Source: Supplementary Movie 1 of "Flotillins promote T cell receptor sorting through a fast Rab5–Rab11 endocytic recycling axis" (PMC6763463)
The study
The authors use photoactivatable proteins and live imaging in Jurkat T cells, on glass coated with activating antibodies (anti-CD3ε and anti-CD28), to test what the membrane-organising proteins flotillin-1 and -2 do in the sorting of internalised T cell receptor.

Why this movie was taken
To follow receptor from the cell surface. TCRζ-PAmCherry (magenta) becomes fluorescent only after 405 nm light, applied to restricted areas of the plasma membrane. Cyan is GFP-Rab5 (left half) or GFP-Rab11a (right half), marking endosomes. Top row: wild type; bottom row: flotillin-1/2 double knockout. In each half, "Experiment" shows both channels; "TCRζ in mask" shows only TCRζ signal inside white outlines drawn from the GFP-Rab signal. Rab5 cells were imaged every 2.5 s (300 frames in the movie description, 150 in the figure legend), Rab11a cells every minute for 10 frames after photoactivation. The halves therefore have different time scales and may not play together. No clock or scale bar is visible in the two frames checked. The description also mentions Rab4, which is not labelled in them.

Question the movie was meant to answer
Does photoactivated TCRζ appear in Rab5 or Rab11a compartments, when, and does this differ between wild-type and knockout cells?

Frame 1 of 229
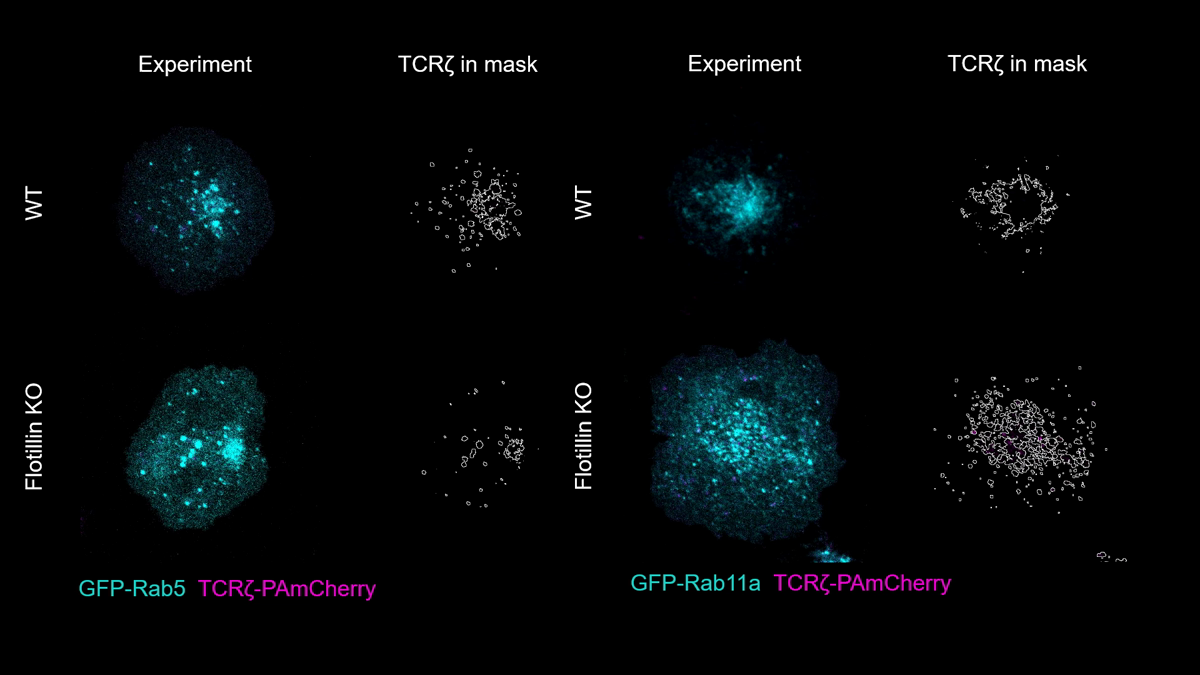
These Jurkat T cells have settled on antibodies that engage CD3 and CD28, imitating an antigen-presenting cell, so their receptors are being triggered and taken up. From other work, internalised TCR first enters Rab5 early endosomes, where cargo is sorted toward degradation or recycling; Rab11a endosomes, usually gathered near the centrosome, return receptor to the surface and help supply the synapse. Flotillins are membrane-organising proteins that may assist this sorting. Because TCRζ-PAmCherry lights up only where 405 nm light strikes the plasma membrane, later signal inside Rab outlines should mostly report receptor that came from the surface.

At present almost no TCRζ is fluorescent, and the masks are essentially empty except for faint specks in the knockout Rab11a cell. These could be spontaneously activated receptor or background, or early delivery if activation has already happened, so they set a baseline to compare against. Rab5 marks scattered vesicles plus a denser cluster in both genotypes. Rab11a forms a compact mass with short tubule-like extensions in the wild-type cell, probably pericentrosomal, but many separate puncta in the broadly spread knockout cell. With one cell each, focal plane, spreading or GFP-Rab expression could explain that difference as well as flotillin loss.

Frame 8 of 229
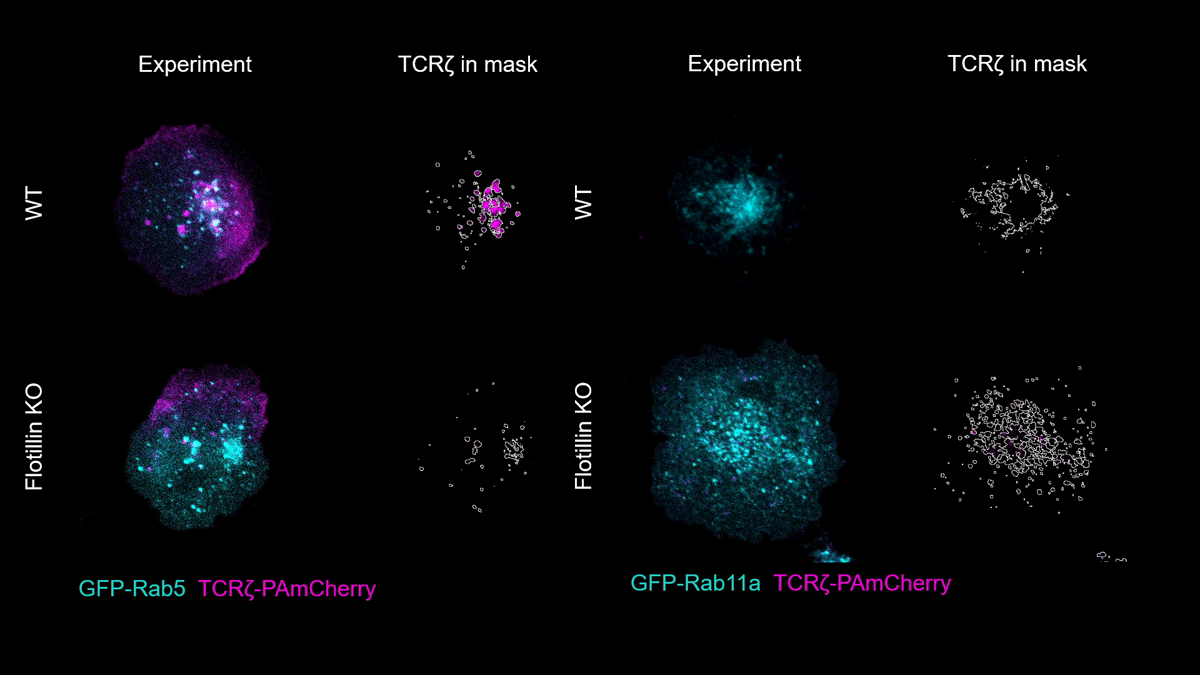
In both Rab5 cells, TCRζ-PAmCherry has been switched on at the plasma membrane, so a pool of receptor can now be followed. It first appears at frame 5 and strengthens in the next image, along one flank in the wild type and one margin in the knockout. Both whole cells brighten between these images, so activation is probably still being delivered; the dimmer signal elsewhere on the wild-type rim could be this or receptor diffusing in the membrane.

Wild-type TCRζ is already inside the clustered Rab5 endosomes in the first lit image and brightens there by about half, whereas the knockout masks stay essentially empty. That fits faster early-endosome entry with flotillins, but the wild-type cluster lies beside the activated flank and the knockout's lies farther from its margin. In similar Jurkat cells most activated TCRζ enters vesicles within 20 s (PMC5913236), so some fresh uptake is possible. Signal present from the start, with no arrival seen, also fits 405 nm light activating receptor already in endosomes, so my earlier assumption that masked signal mostly came from the surface needs caution.

Some bright wild-type TCRζ puncta lack Rab5, probably other compartments. One lies where a faint speck was visible before activation. The Rab11a cells are unchanged, so they say nothing yet about recycling.

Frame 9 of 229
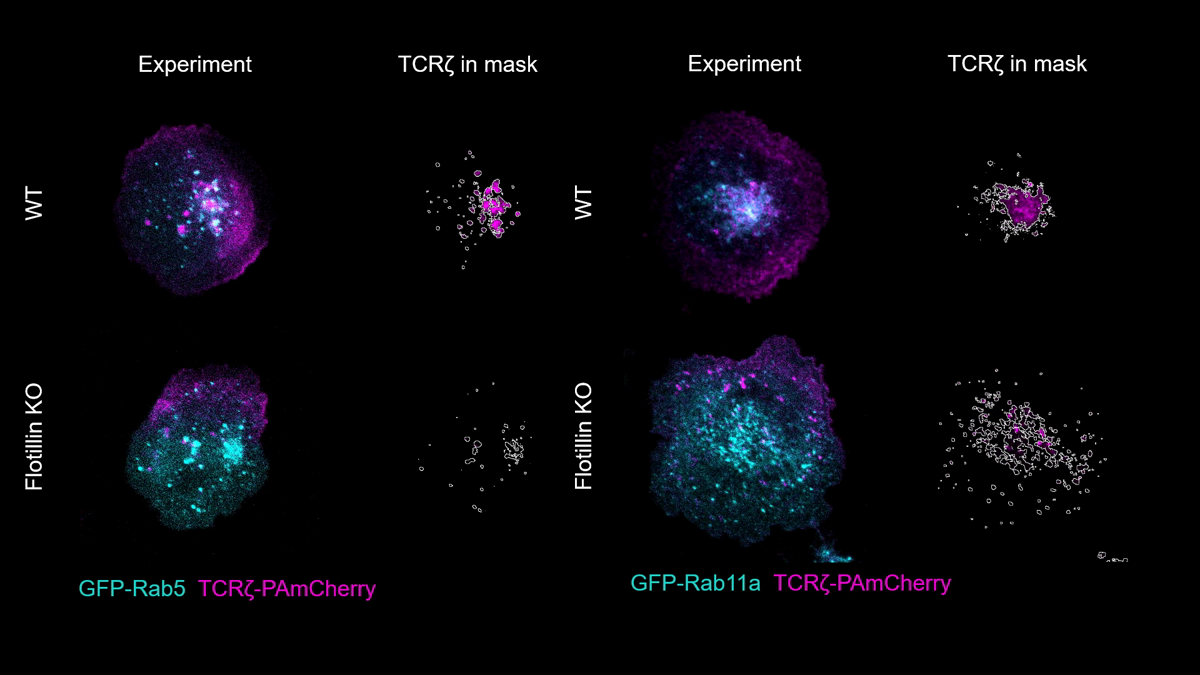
TCRζ-PAmCherry has now been switched on in both Rab11a cells. In the wild-type cell it lights the membrane around most of the rim and already fills the central Rab11a mass. In the knockout it lights mainly one margin, with bright puncta just inside that mostly lack Rab11a, and only a few masks contain receptor.

This fits flotillins helping receptor reach recycling endosomes, but one step cannot show transport. At most about a minute may separate these images, if no pause was cut, and TCRζ is present on first appearance rather than seen arriving. The 405 nm light may have activated receptor already stored inside: some knockout puncta lie near faint specks seen before, probably vesicles brightening in place. The wild-type mask also merges into one broad region, so it could include membrane signal overlying the endosomes, and activation looks wider there.

The Rab5 panels show no new image here, so they add nothing.

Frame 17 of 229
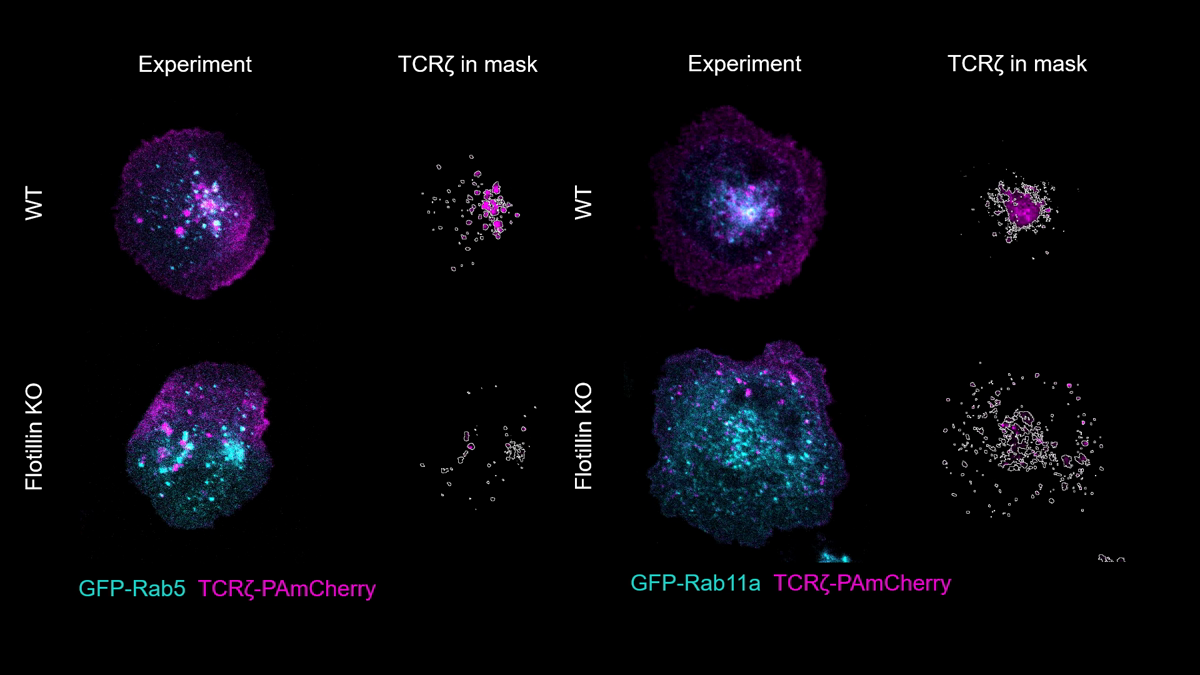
In the Rab5 knockout cell, photoactivated TCRζ now shows up in internal vesicles and in a few Rab5 endosomes, so without flotillins receptor can still occupy both. Puncta below the lit membrane become numerous while whole-cell TCRζ also rises, until about frame 14, so continued activation as well as uptake may strengthen them. Many abut a chain of Rab5 endosomes rather than coincide with it. Two neighbouring compartments in the chain and a small one near the lit margin contain receptor, and one at the edge of the large Rab5 cluster gains it faintly, while the body of the cluster gains little. The difference from wild type may therefore lie in how fully Rab5 endosomes are loaded more than in uptake itself, in line with earlier work finding that flotillins are not required for TCR internalisation (PMC5913236).

In the wild-type cell, the activated flank dims while the rest of the membrane brightens, consistent with receptor diffusing in the membrane. Its Rab5 cluster stays loaded.

The Rab11a cells change in one late step. Wild-type receptor persists in the central mass as the margin reshapes. In the knockout, bright puncta regroup and a few peripheral masks gain TCRζ, so Rab11a entry is not abolished.

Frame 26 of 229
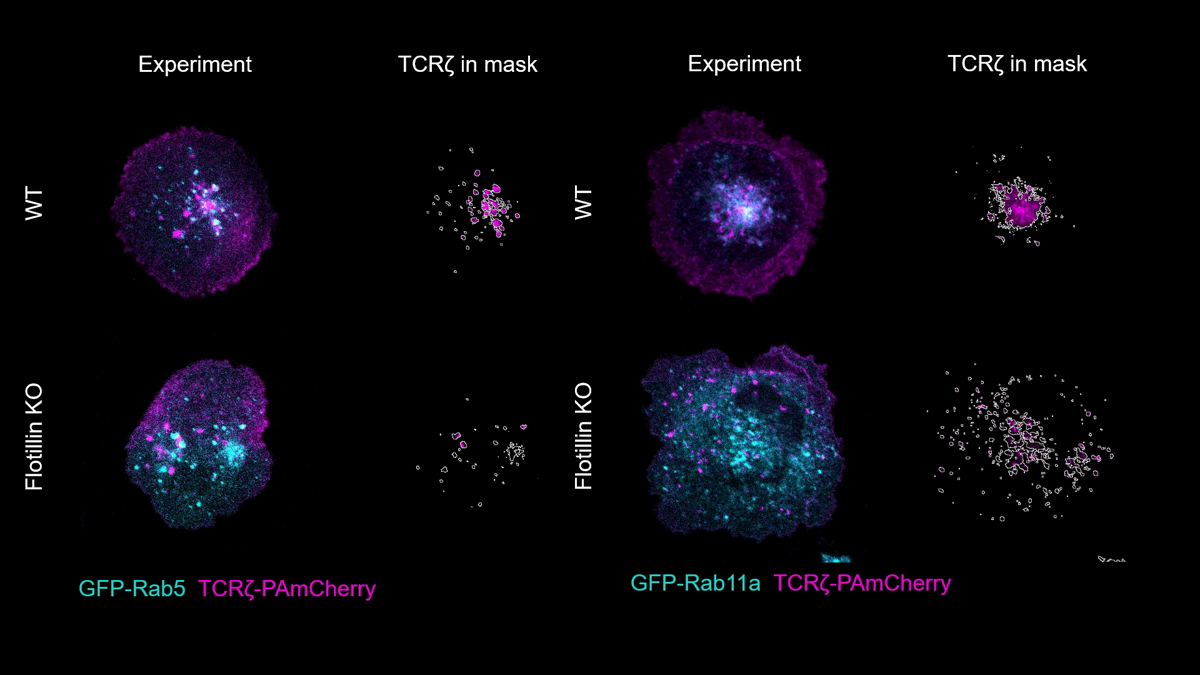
In the knockout Rab5 cell, the same few Rab5 endosomes hold more photoactivated TCRζ: two neighbouring compartments of the chain and one close to the lit margin strengthen over successive images, while the large Rab5 cluster gains only a faint signal. Flotillin loss therefore does not abolish Rab5 entry, and this persistence over several images argues against chance passing, although many bright puncta still sit beside Rab5. The wild-type cluster remains loaded but dims slightly, and its activated flank fades further as the rest of the membrane rises, fitting continued spread, perhaps with bleaching.

The Rab11a cells change in a single step, nominally one minute, so individual vesicles cannot be followed across it. Wild-type TCRζ stays concentrated in the central Rab11a mass, with bright receptor spots and short arms along its edge, fitting a tubular recycling compartment being remodelled. In the knockout, TCRζ puncta now lie farther from the lit margin, mostly outside Rab11a, suggesting that receptor-bearing carriers disperse without efficiently entering it. A larger marker-free area, possibly the nucleus or a vacuole, shows that the focal plane or cell shape also shifted, so some puncta may merely have come into view.

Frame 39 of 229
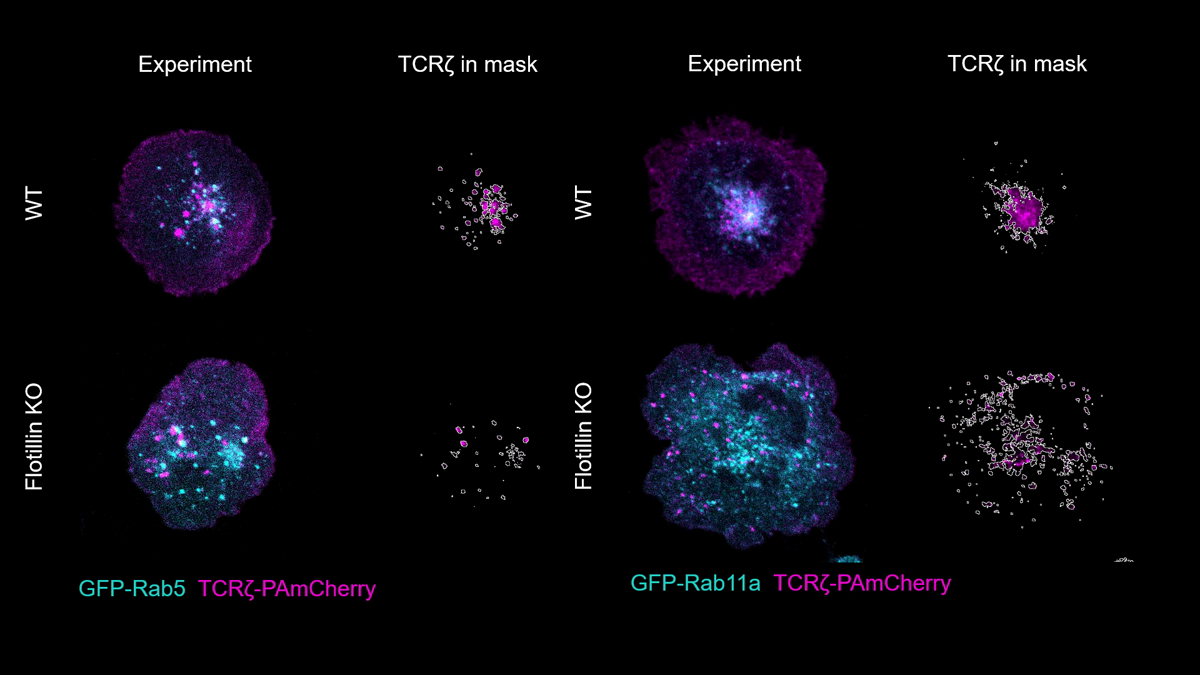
In the knockout Rab11a cell, receptor begins to build up modestly in the recycling compartment while its carriers disperse. Over two image steps, nominally two minutes, TCRζ puncta spread into the half of the cell far from the activated margin, and that margin dims as the rest of the rim brightens, fitting diffusion or internalisation. Rab11a masks hold a larger share of the cell's receptor, rising from about 15% to 20%, chiefly in scattered masks bordering the marker-free area and in a streak at the edge of the central Rab11a network. The masks also cover more of the cell and total TCRζ in the imaged plane rises, so overlap or focus could produce part of this. The lamella reshapes as well, so puncta cannot be matched between steps.

Wild-type Rab11a endosomes stay compact and hold a steady share while the surrounding lamella keeps receptor, so an internal pool and a surface pool coexist; exchange between them is not resolved.

In the Rab5 knockout, the same few compartments retain receptor, and one farther from the lit margin begins to gain it, suggesting limited entry with fairly stable residence. The large cluster holds only faint signal. The wild-type cluster remains loaded though dimmer, with TCRζ puncta also extending outward from it.

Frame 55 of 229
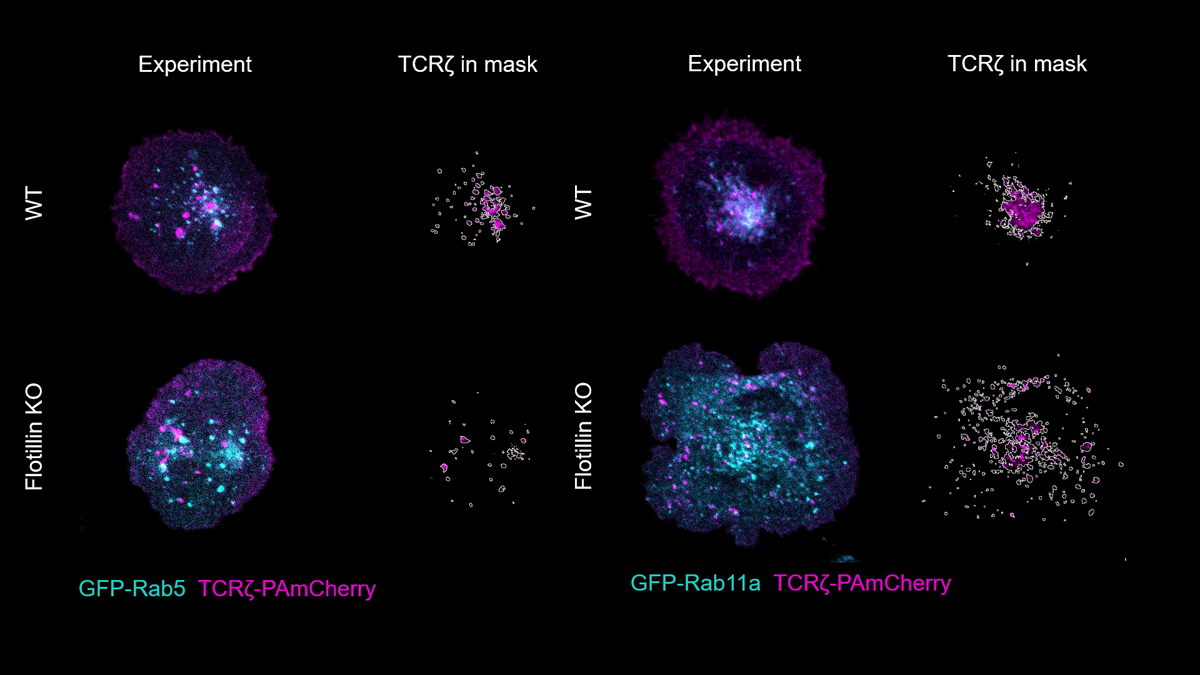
In the knockout Rab5 cell, receptor occupancy of early endosomes is stable in some compartments and changeable in others. Of the two neighbouring compartments in the chain, the inner one keeps its TCRζ in every image, while its partner nearer the lit margin loses it by frame 47. The compartment beside the opposite part of the margin dims without emptying, and another, farther from the lit membrane, fills over successive images. Retention in one and gradual gain in another fit real entry; loss in the third could be exchange, brief contact or a vesicle leaving the focal plane. The large Rab5 cluster also gains a weak signal, well below the wild type's. The wild-type cluster stays loaded but dims, its receptor is redistributed among fewer bright spots, and a TCRζ punctum appears near the rim away from the activated flank, probably a mobile carrier.

Across two Rab11a steps, nominally two minutes, the knockout's central network gains small, scattered receptor-positive masks, so some TCRζ probably reaches recycling endosomes slowly; denser masks also raise chance overlap. Many puncta remain outside Rab11a, some grouped in the reshaping peripheral lobes. Wild-type Rab11a loosens from its tight core but still concentrates TCRζ, suggesting the compartment remodels without losing its receptor pool.

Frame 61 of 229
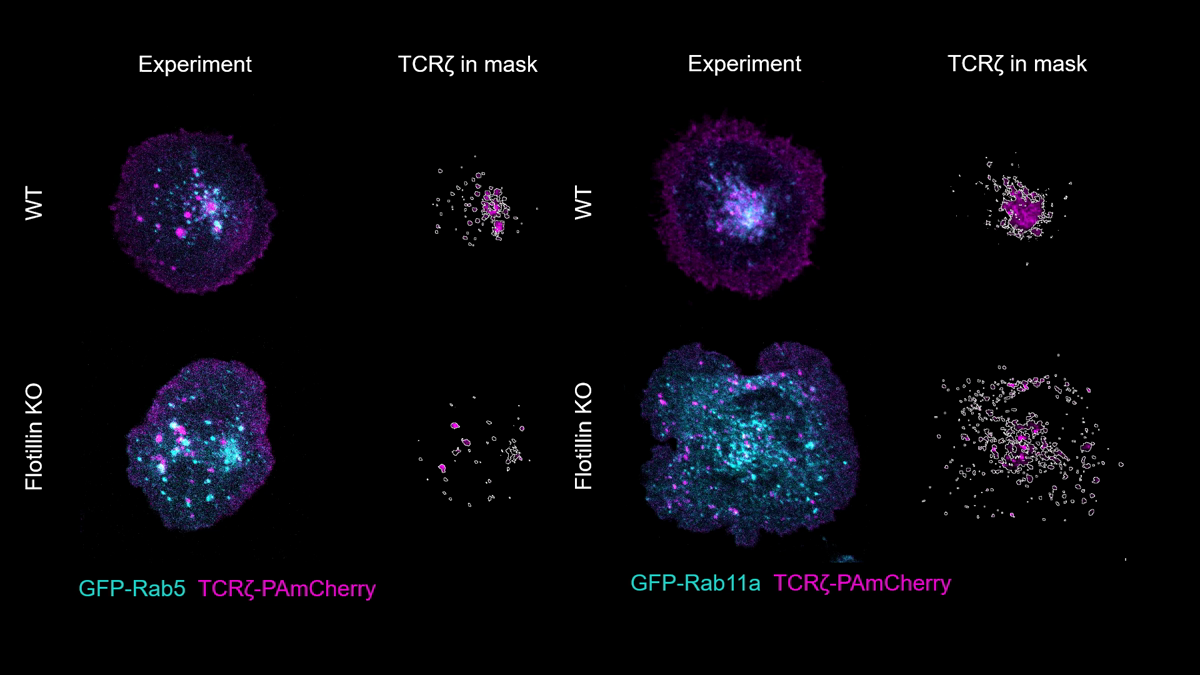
In the flotillin knockout, one Rab5 endosome abruptly regains receptor. The compartment of the chain nearer the lit margin, which had lost its TCRζ, becomes strongly positive and brighter for Rab5 between nearby images, while the adjoining TCRζ group remains distinct. Such an abrupt gain fits a receptor carrier docking or fusing, or the endosome moving into better focus, more than gradual filling. The inner compartment of the chain and the one farther from the lit membrane keep their receptor, and the large Rab5 cluster has only a weak signal, so entry appears possible but confined mainly to a few endosomes.

In the wild-type cell, the Rab5 cluster stays loaded, including a compartment at its edge. The punctum near the rim lies slightly farther inward, supporting a mobile carrier, and faint puncta appear nearer the opposite margin, perhaps new carriers or vesicles entering focus.

No new image was acquired of either Rab11a cell, so this interval says nothing about recycling.

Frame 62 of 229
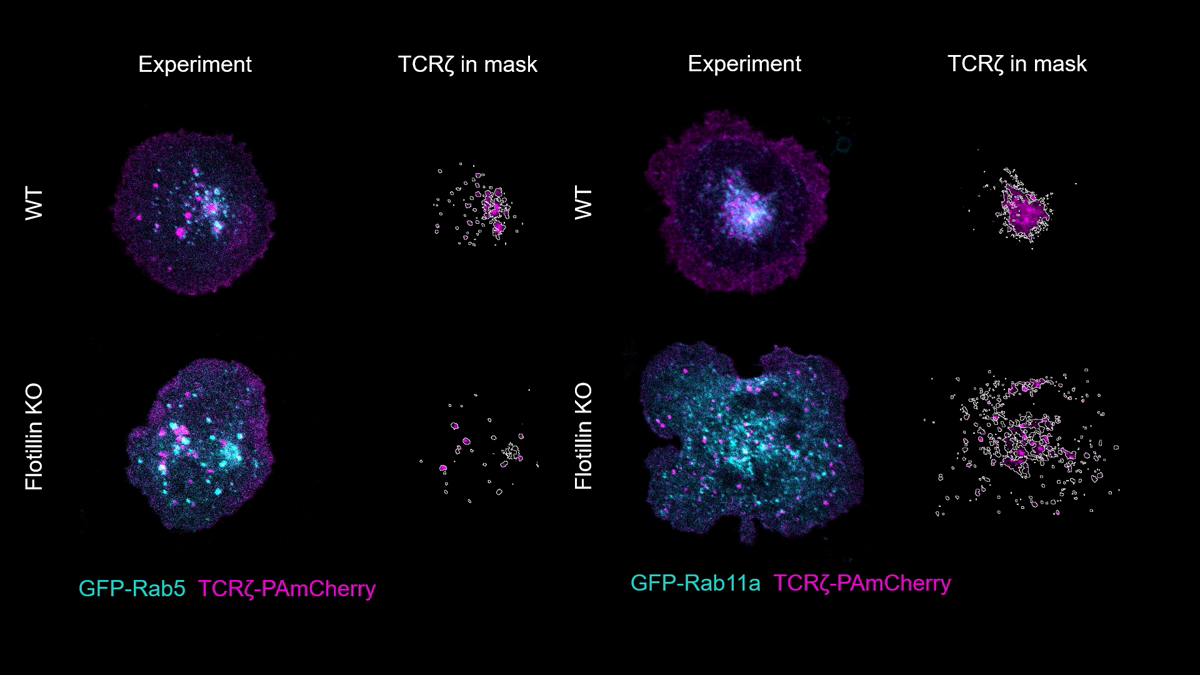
In the knockout Rab11a cell, more receptor now sits within the central recycling network. Over one step, nominally a minute, TCRζ puncta thin out in the peripheral lobes and along the edge of the marker-free area, while several appear among the central Rab11a endosomes, where more masks contain receptor. This fits carriers moving inward, probably along microtubules, and supports slow rather than absent delivery. Many still look like distinct spots lying between Rab11a structures, so they may be neighbours rather than cargo inside them. The marker-free area also changes shape and the lobes remodel, so a focal shift could contribute, and no punctum can be traced across the step.

Wild-type Rab11a gathers back into a tighter core that keeps its receptor, so the earlier loosening was reversible, and the surrounding lamella still carries TCRζ.

The Rab5 cells advance by a single image and change little: the wild-type cluster stays loaded, and the knockout's few positive endosomes persist beside a weakly labelled cluster.

